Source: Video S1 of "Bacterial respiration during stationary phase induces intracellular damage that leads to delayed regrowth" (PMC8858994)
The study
The authors keep E. coli cultures in stationary phase (nutrient-depleted) for different times, move cells to fresh medium, and follow single cells by time-lapse microscopy. They also test what the chaperone DnaK, known to help dissolve protein aggregates, does in this setting.

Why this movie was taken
It belongs to the experiments on the dnaK deletion mutant (ΔdnaK, Keio collection, parent strain BW25113). Cells from a stationary-phase culture (probably 16 h old, as in the related figure; the caption does not give the age) were placed on a 1% agarose pad with fresh LB at 37°C. Single panel, greyscale, apparently phase contrast with a 100x objective: the cell is dark on a grey background. No fluorescent marker is shown. The clock at upper left gives time since exposure to fresh medium (hours:minutes), from 00:00 to 03:58. The frame interval is not stated and some frames are repeats. No scale bar.

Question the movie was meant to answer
What happens to the size and shape of a starved ΔdnaK cell over the hours after it is given fresh medium?

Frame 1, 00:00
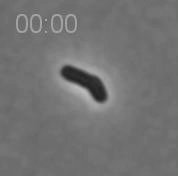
A single ΔdnaK *E. coli* cell has just met fresh LB after starvation, and it is still in the form stationary phase left it. In stationary phase, *E. coli* largely shuts down ribosome production, wall synthesis and division, and damaged proteins can collect into aggregates. On return to nutrients, a cell normally rebuilds its translation capacity during a lag. It then elongates as MreB-guided enzymes insert peptidoglycan along its side wall, and divides once FtsZ assembles a ring at midcell. DnaK, working with DnaJ, GrpE and ClpB, refolds proteins and helps pull aggregates apart. This cell lacks that help, so the movie tests whether it can restart growth and keep growth coupled to division.

The cell is evenly dark in phase contrast, which suggests a dense, intact cytoplasm, though that does not prove it is viable. It is about four times as long as wide, fairly long for a starved cell, which usually shortens by dividing as growth stops. In other work, dnaK mutants often divide poorly and form filaments, so a missed division is plausible. The rod bends sharply nearer one pole, with no clear constriction; the kink could be a wall deformity or an unresolved septum between two sister cells. Mature aggregates can show up as phase-bright spots even without a marker, whereas earlier ones need one such as IbpA (PMC8406143). No such spot is evident here, so large aggregates are not seen but smaller ones are not excluded.

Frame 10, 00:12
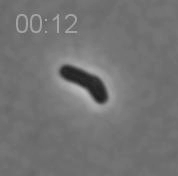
The ΔdnaK cell is swelling slightly but is still essentially in lag: twelve minutes of rich medium have produced about 4-5% of extra length and roughly 3% of extra girth, with both poles edging outward. *E. coli* growing at full speed in LB at 37°C doubles its mass in about 20 minutes, so it would have enlarged by roughly half in this time. Most of the gain in length comes within the first eight minutes, and then it slows. That timing, and the widening that goes with it, fit water uptake as the cell adjusts to the new medium, because wall insertion along the sides normally lengthens *E. coli* at nearly constant width. A slight focus shift could also contribute, so I would not yet call it growth.

The cytoplasm stays uniformly dark, so the cell shows no sign of lysis. It is probably remaking ribosomes and enzymes, perhaps more slowly without DnaK, but a wild-type cell can also lag this long. The bend persists and no constriction appears there, which leaves both explanations for the kink open.

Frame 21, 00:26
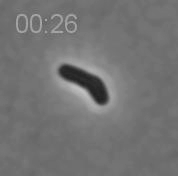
The ΔdnaK cell keeps enlarging slowly, now as a sustained trend rather than a single jump. Over these 14 minutes it gains another 4-5% in length as both poles creep outward in the same direction, and it also becomes a few percent wider, most clearly in the short arm beyond the bend. The steady lengthening could include early peptidoglycan insertion, since *E. coli* poles are nearly inert and new material along the side walls would push them apart. The widening points as well to turgor inflating the existing wall, because a rod growing normally holds its width. Probably both contribute; the interior stays equally dark, so a focus change explains it less well.

If this pace held, doubling in length would take over three hours, so the cell remains far from full-speed growth in LB. Rebuilding ribosomes probably still limits it. Missing DnaK could slow this by leaving proteins misfolded or aggregated, but one cell without a wild-type comparison cannot show that.

The bend persists as the arms on either side lengthen slightly, and no constriction appears, so the cell shows no visible progress toward division.

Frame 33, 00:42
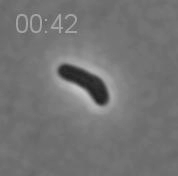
The ΔdnaK cell's slow enlargement comes to an end in this interval. It lengthens by about another 2% until 00:40, which brings the gain since nutrients returned to about 11%, and then both poles begin to draw back; by 00:42 the net gain here is only about 1%. The cell has never sped up. A recovering cell would normally accelerate as new ribosomes make more ribosomes, so growth that fades out fits an envelope inflating toward a limit, perhaps with a little wall insertion, better than biosynthesis starting up.

Something upstream of sustained wall synthesis therefore probably still limits the cell. Uncleared aggregates, or enzymes left misfolded without DnaK, could be responsible, but individual lag times also vary widely in wild-type populations.

The interior starts to pale very slightly beyond the bend in the last minutes, too little to interpret alone, and the outline is smooth with no sign of lysis. The bend shows no constriction, making a nearly finished septum there somewhat less likely, though a stalled one remains possible.

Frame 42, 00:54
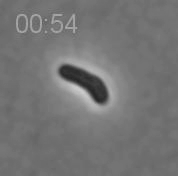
The dark body of the ΔdnaK cell is now shrinking rather than growing. Over these 12 minutes it loses about 3-4% of its length, steadily and at both poles, with roughly two thirds of the loss at the pole nearest the bend. This is more than the cell gained in the previous interval and returns it to its length at about 00:20. Newly built peptidoglycan would not normally be lost this way, so part of the earlier lengthening was probably reversible stretching by turgor.

The girth hardly changes, however, although a wall losing turgor should become narrower as well as shorter. Cytoplasm drawing back from the ends of a wall that stays put would fit better. The cytoplasm also becomes paler, most strongly beyond the bend. Water loss alone would concentrate it and tend to darken it, so paling with shrinkage hints at loss of cytoplasmic material. A slow change in focus or tilt could also shorten and pale the cell together, so this is not yet evidence of death. A role for missing DnaK remains a guess.

The bend is unconstricted, and the cell shows no abrupt lysis.

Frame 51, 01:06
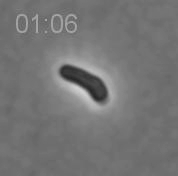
The ΔdnaK cell is still shrinking rather than growing, and its cytoplasm now seems to be drawing back from the envelope at the pole nearest the bend. The dark body loses another 4-5% of its length, more at this pole than at the other, and from about 01:00 a faint grey cap is left beyond its dark edge. The cap's outer limit retreats less than half as far as the dark edge. Dense cytoplasm makes most of the phase contrast, so the cap could be periplasm widening as the inner membrane pulls away from a wall that largely stays in place.

The cytoplasm also keeps paling, most clearly beyond the bend, so water loss alone still fits poorly. Falling turgor with slow leakage of solutes and cytoplasmic material is possible. A gradual tilt or focus drift is a serious alternative, because shortening and paling proceed in step, as they would if the cell were leaving the focal plane. The cell has not lysed abruptly, and the bend remains unconstricted.

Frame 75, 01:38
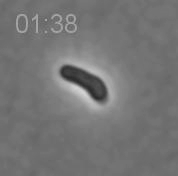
The ΔdnaK cell has settled into a nearly static, non-growing state: over 32 minutes its dark body loses only another 1-2% or so in length, barely above edge blur and much more slowly than before. Most of the turgor that could be lost may already be gone, leaving a wall that keeps the bent rod's shape without any need for metabolism.

The grey cap at the pole nearest the bend persists without clearly widening, so a passing focus shift is less likely, though a fixed tilt is not excluded. If it is retracted cytoplasm, an energized *E. coli* would normally take up potassium and other solutes and refill the space within tens of minutes, and this cell has not.

The interior also pales slightly and gradually inside a darker rim, which fits slow leakage better than healthy dormancy. Death is therefore plausible but unproven, and there is still no elongation or constriction.

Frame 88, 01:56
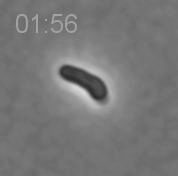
The ΔdnaK cell remains arrested, but the slow retraction has stopped. Its dark body shows no net change in length beyond edge noise over these 18 minutes, and the far pole creeps outward by about 1%, barely more than that noise. Nearly two hours in rich medium have therefore brought no visible regrowth, although a very long lag cannot be excluded by size alone.

At the pole nearest the bend the grey cap persists, mostly on the outer side of the curve. Its dark edge jumps back and forth by 1-2% of cell length from one view to the next, paling the interior each time it withdraws. Cytoplasm could not plausibly retract and refill within two minutes again and again, so these jumps are most likely focus flicker, and they hide any slow movement of the inner membrane. If the cap is widened periplasm, it is being neither clearly enlarged nor refilled.

The interior shows no lasting further paling inside its darker rim, so there is no sign of continuing leakage here. The cell keeps most of its contrast and has not burst, and no constriction appears.

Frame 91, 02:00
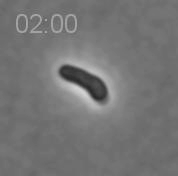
The ΔdnaK cell stays arrested through these four minutes, with no clear elongation or constriction. The pole far from the bend shifts outward by about 1% of cell length at most, which is within the edge blur and too little to count as renewed wall insertion.

The cytoplasm looks palest inside its rim at 01:58, then darker and more even at 02:00. A cell could not plausibly lose and regain that much dense material in two minutes, so this is most likely focus flicker again. The dark edge at the pole nearest the bend advances by about 2% of cell length in the same step, so part of the apparent cap width, and of the cell's measured length, depends on focus and not on the inner membrane.

The grey cap itself persists through this flicker, which favours a real gap or a fixed tilt over momentary defocus. If it is widened periplasm, the cell has not yet rebuilt enough turgor to refill it.

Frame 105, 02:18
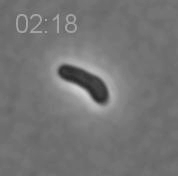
The ΔdnaK cell is now probably refilling its envelope, its first sign of recovery after more than an hour of arrest. At the pole nearest the bend, the dark cytoplasm advances into the grey cap step by step over these 18 minutes, leaving only a thin remnant. The dark body gains roughly 5% in length, about two thirds of it there and one third at the far pole, which has no cap. At the pole nearest the bend the cell's outer limit also moves out, about half as far as the dark edge. Refilling inside the existing wall would account for part of the gain, and slight stretching of the wall as turgor rises for the rest.

The likely driver would be an intact, energized inner membrane importing potassium and other solutes, with water following. In other work, starved *E. coli* cytoplasm can shrink from one pole and re-expand before growth resumes. The cytoplasm darkens as it expands, which argues against passive swelling through a leaky membrane, and my earlier suggestion of slow leakage and plausible death looks less likely. However, swelling by water alone should dilute and pale the cell. Lengthening with darkening is the earlier shrinkage and paling run backward, so a gradual return of focus or tilt could produce much of it.

No constriction appears.

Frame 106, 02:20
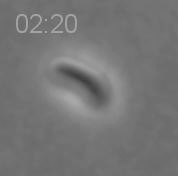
The ΔdnaK cell shows no change here that can be assigned to its biology: within two minutes it appears to thin and pale, but its edges blur and its halo spreads at the same time, as expected when a cell drops out of focus. Real thinning would require the wall to narrow along the whole rod almost at once, which peptidoglycan remodelling cannot do this fast. Sudden lysis could pale a cell this quickly, but would normally leave a sharp, pale ghost. This cell still has a dark, bent core, so lysis is unlikely, though the blur does not rule out some loss of contents.

Whether the cytoplasm is still refilling the pole nearest the bend, or the cell has begun elongating or constricting, cannot be judged now. The stepwise refilling up to 02:18 remains the best sign of recovery. This focus jump neither supports nor weakens it, and a sharp view is needed to test whether the regained volume persists.

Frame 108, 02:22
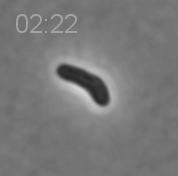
The ΔdnaK cell is intact, and its cytoplasm now appears to fill the envelope right up to the pole nearest the bend, where no grey cap remains. Back in focus, it is dense and dark with a smooth outline, so the thinning and paling at 02:20 were optical and lysis is ruled out.

The dark body is also about 6% longer than at 02:18, and it gains at both poles and darkens throughout. This step is nearly as large as all the stepwise refilling before it, yet it takes only four minutes and coincides with refocusing, so most of it is probably optical. Restoring focus undoes the same combination of poles drawn in and interior paled that developed after 00:42. Much of that shrinkage and paling, and perhaps some of the cap, was therefore probably the cell slipping out of the best focal plane, which weakens both my slow-leakage reading and the case for a large loss and recovery of turgor.

Seen sharply, the cell is only about 2% longer than at its greatest length at 00:40. It has kept its early enlargement but has added little since. The bend persists without a constriction, so division is not visibly under way.

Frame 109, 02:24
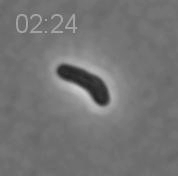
The ΔdnaK cell does not visibly change over these two minutes: both poles stay in place to within the edge blur, and its width and dark, even cytoplasm are the same. The grey cap does not return at the pole nearest the bend. The refilled state therefore holds in a second sharp view, as expected if the inner membrane is intact and maintaining turgor, although a lasting shift in focal plane since 02:20 could still hide a thin remnant.

The cell is not yet growing at full speed. A cell doubling every 20 minutes would have lengthened by about 7%, enough to see here, whereas slower wall insertion would stay hidden. Volume recovery probably comes before rapid biosynthesis, with ribosomes or enzymes still limiting, but whether missing DnaK prolongs that step remains a guess. The bend shows no constriction.

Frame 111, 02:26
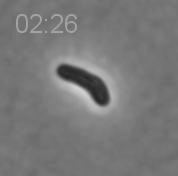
The ΔdnaK cell again shows no measurable change: over these two minutes neither pole moves beyond the edge blur, and the cytoplasm stays dense and dark right up to the pole nearest the bend. This is the third sharp view since 02:22 without the grey cap, so the refilled volume is stable on this short scale. That fits an energized inner membrane holding turgor, although these views probably share one focal plane and cannot rule out a thin hidden remnant.

The four minutes since 02:22 set a firmer limit on growth. Doubling every 20 minutes would have added about 15% in length, which is clearly absent, while doubling in an hour or more would add 5% or less and could be missed. Restored turgor alone has therefore not brought rapid wall insertion, probably because biosynthesis is still limiting. The bend remains unconstricted.

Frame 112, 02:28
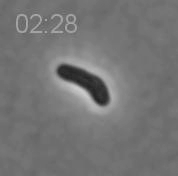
The ΔdnaK cell still holds its refilled volume without measurable growth. Over these two minutes both poles and the width stay the same to within the edge blur, and the cytoplasm remains dense and dark right up to the pole nearest the bend. A leaky or de-energized inner membrane would be expected to let the cytoplasm pale or draw back again, and neither happens, although two minutes is a short test.

Six minutes have now passed since 02:22 without clear elongation. Doubling every 20 minutes would have added about 23% in length, and even hourly doubling about 7%, so any wall insertion is probably slower than that. The cell therefore seems to have regained turgor but not yet the biosynthetic capacity for rapid growth. Whether misfolded proteins left without DnaK are holding it back remains a guess. No constriction appears, at the bend or elsewhere.

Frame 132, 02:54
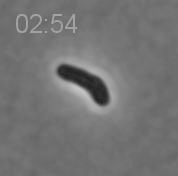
The ΔdnaK cell is arrested rather than merely slow. Over these 26 minutes neither pole moves outward beyond the edge blur, and its width, bend and unconstricted outline stay the same. Even hourly doubling would have added about 35% in length, whereas any gain here is below 2-3%, so net wall insertion is close to zero almost three hours after nutrients returned.

The cytoplasm stays dense and dark up to the pole nearest the bend, with no returning gap or paling. That fits an intact envelope holding its contents, but not necessarily active metabolism: a dormant cell, or a dead one with a gelled, aggregate-rich cytoplasm, could look equally static.

I was too quick to read the refilling by 02:18 as the start of recovery, since no growth has followed; the refilling may have been a limited turgor change, or partly tilt. A deep block in protein synthesis or folding without DnaK is possible, but this cell alone cannot show it.

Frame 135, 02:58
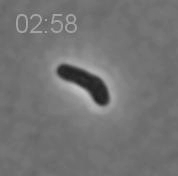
The ΔdnaK cell remains arrested nearly three hours after nutrients returned. Over these four minutes both poles, the width and the bend stay in place to within the edge blur. Doubling every 20 minutes would have added about 15% in length, so fast growth has not begun, although a restart at an hourly doubling pace would add only about 5% and be near the limit of what can be seen.

The cytoplasm stays dense and dark up to the pole nearest the bend, so the cell shows no new retraction or loss of contents. Such a short, static stretch adds little to the choice between deep dormancy, a very long lag and death without lysis, because a stiff wall and a crowded cytoplasm can keep this form with little or no metabolism. No constriction appears, so division is not visibly under way either.

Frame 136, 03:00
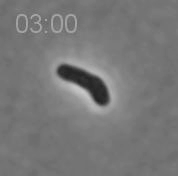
The ΔdnaK cell does not visibly change over these two minutes: both poles, the width and the bend stay in place to within the edge blur, and the cytoplasm remains dense and dark right up to the pole nearest the bend. Doubling every 20 minutes would have added about 7% in length, enough to see, so rapid wall insertion has still not begun three hours after nutrients returned; slower growth would be hidden over so short a step.

The steady contrast shows that the cell is neither lysing nor drawing its cytoplasm back again, but it does not show whether the cell is metabolically active. Deep dormancy, a very long lag and death without lysis all remain possible, and no constriction points to division.

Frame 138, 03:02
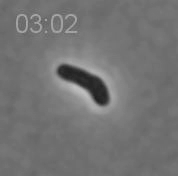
The ΔdnaK cell stays arrested, with no visible change over these two minutes. Both poles, the width and the bend hold their places to within the edge blur, and the cytoplasm remains dense and dark right up to the pole nearest the bend. A restart at full speed would have added about 7% in length, so rapid wall insertion has still not begun. An hourly doubling would add only about 2%, too little to judge from this step.

The envelope is still keeping its contents in, with no new retraction, paling or lysis. That could reflect a membrane actively holding turgor, or simply a stiff wall around a crowded, inactive cytoplasm, so this step does not help separate a very long lag from deep dormancy or death without lysis. No constriction appears at the bend or elsewhere.

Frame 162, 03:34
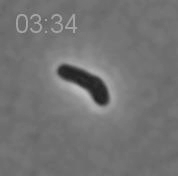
The ΔdnaK cell is still arrested: over these 32 minutes it neither elongates nor widens, and both poles and the bend stay in place to within the edge blur. Even hourly doubling would have added about 45% in length, whereas any gain here is below 2-3%. This rules out the slow restart that the short steps around 03:00 could not exclude. Net wall insertion is therefore essentially nil three and a half hours after nutrients returned.

The cytoplasm stays dense up to both poles, and no gap reopens at the pole nearest the bend, so the volume regained by 02:22 has lasted more than an hour. That stability fits an intact envelope, but a crowded, inactive cytoplasm would also keep its contrast. Deep dormancy or death without lysis now seems more likely than a lag about to end. Protein aggregates left unresolved without DnaK could underlie the block, but that remains a guess. No constriction appears.

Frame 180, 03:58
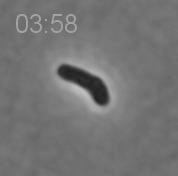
The ΔdnaK cell ends the movie still arrested. Over these last 24 minutes both poles, the width and the bend hold to within the edge blur, where even an hourly doubling would have added about 32% in length. The lag I thought unlikely to end at 03:34 has indeed not ended within the movie.

Across nearly four hours in fresh LB, this cell made one small lasting change. It lengthened by about 11% and widened by several percent in the first 40 minutes, and it ends at essentially that size, about 12% longer than at the start. That is far short of a doubling, and swelling of the wall with at most limited insertion would account for it. No sustained growth and no constriction followed. The bend never developed into a division site, so a nearly finished septum there is now unlikely; a fixed wall deformity fits better.

The cytoplasm stays dense up to both poles, so the cell has not lysed, but deep dormancy and death with an intact envelope would look alike here. In other work, *E. coli* clear aggregates as they resume growth, and cells that fail to resume keep large phase-bright ones (PMC8406143). No such spot is evident in this cell, so aggregates left undissolved without DnaK remain a guess. Testing that would need an aggregate marker, a viability dye and wild-type cells of the same age.

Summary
Starved *E. coli* normally answers fresh nutrients by rebuilding ribosomes, inserting new wall along its sides and then dividing. DnaK normally helps refold and disaggregate damaged proteins, which could ease this restart. This ΔdnaK cell never visibly restarted sustained growth.

The cell enlarged slowly for the first 40 minutes, gaining about 11% in length and several percent in width, probably by swelling with at most limited wall insertion. Its dark body then shortened and paled, and from about 01:00 a grey cap lay at the pole nearest the bend, possibly where cytoplasm had drawn back from the envelope. From about 02:00 to 02:18 the cap shrank stepwise. The blur at 02:20 was loss of focus. Refocusing at 02:22 lengthened the cell by about 6% and darkened it, undoing most of the change that began after 00:40, so much of that episode was probably focus drift or tilt rather than lost and regained turgor.

From 02:22 to 03:58 the cell was static, without constriction or lysis, at about the size it had reached by 00:40. Deep dormancy and death inside an intact envelope both remain possible.

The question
The starved ΔdnaK cell enlarges slightly and then stops. It remains a bent, undivided rod, ending about 12% longer and roughly 5-8% wider along most of its length, with nearly all of this gained in the first 40 minutes. The frames at 00:00, 00:40 and 03:58 show the early gain that lasts, 01:06 shows the apparent retraction, and 02:22 to 03:58 show the arrest; 02:20 cannot be measured.

The movie answers the question clearly for this cell, but only partly for the mutant. One cell without wild-type or complemented controls cannot show how common this arrest is, whether DnaK loss causes it, or whether the cell is alive.

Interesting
First, the cell swells early in both length and width and then stops abruptly near 00:40. This could be turgor inflating a relaxed wall, with biosynthesis too weak to follow. I am fairly confident of the enlargement but not of its cause. A fluorescent D-amino acid would show whether new wall was inserted, and an osmotic shock would show how much of the length is elastic.

Second, the cytoplasm appears to retract, with a cap at only one pole, and later to refill. Lost and recovered turgor is possible, but my confidence is low, because refocusing reproduced most of the apparent recovery. The cap's stepwise loss before that is the best evidence for a real gap. Inner-membrane and periplasmic markers with z-stacks, and a membrane-potential dye, would test it.

Third, the sharp bend lasts throughout, without becoming a visible division site. I am confident that it persists, but not of its cause: a fixed wall deformity seems likelier than a stalled septum, and a bulky aggregate is a guess, with no phase-bright spot evident there. FtsZ, membrane and IbpA markers would distinguish these, and comparing many straight and bent cells would show whether bending predicts arrest.

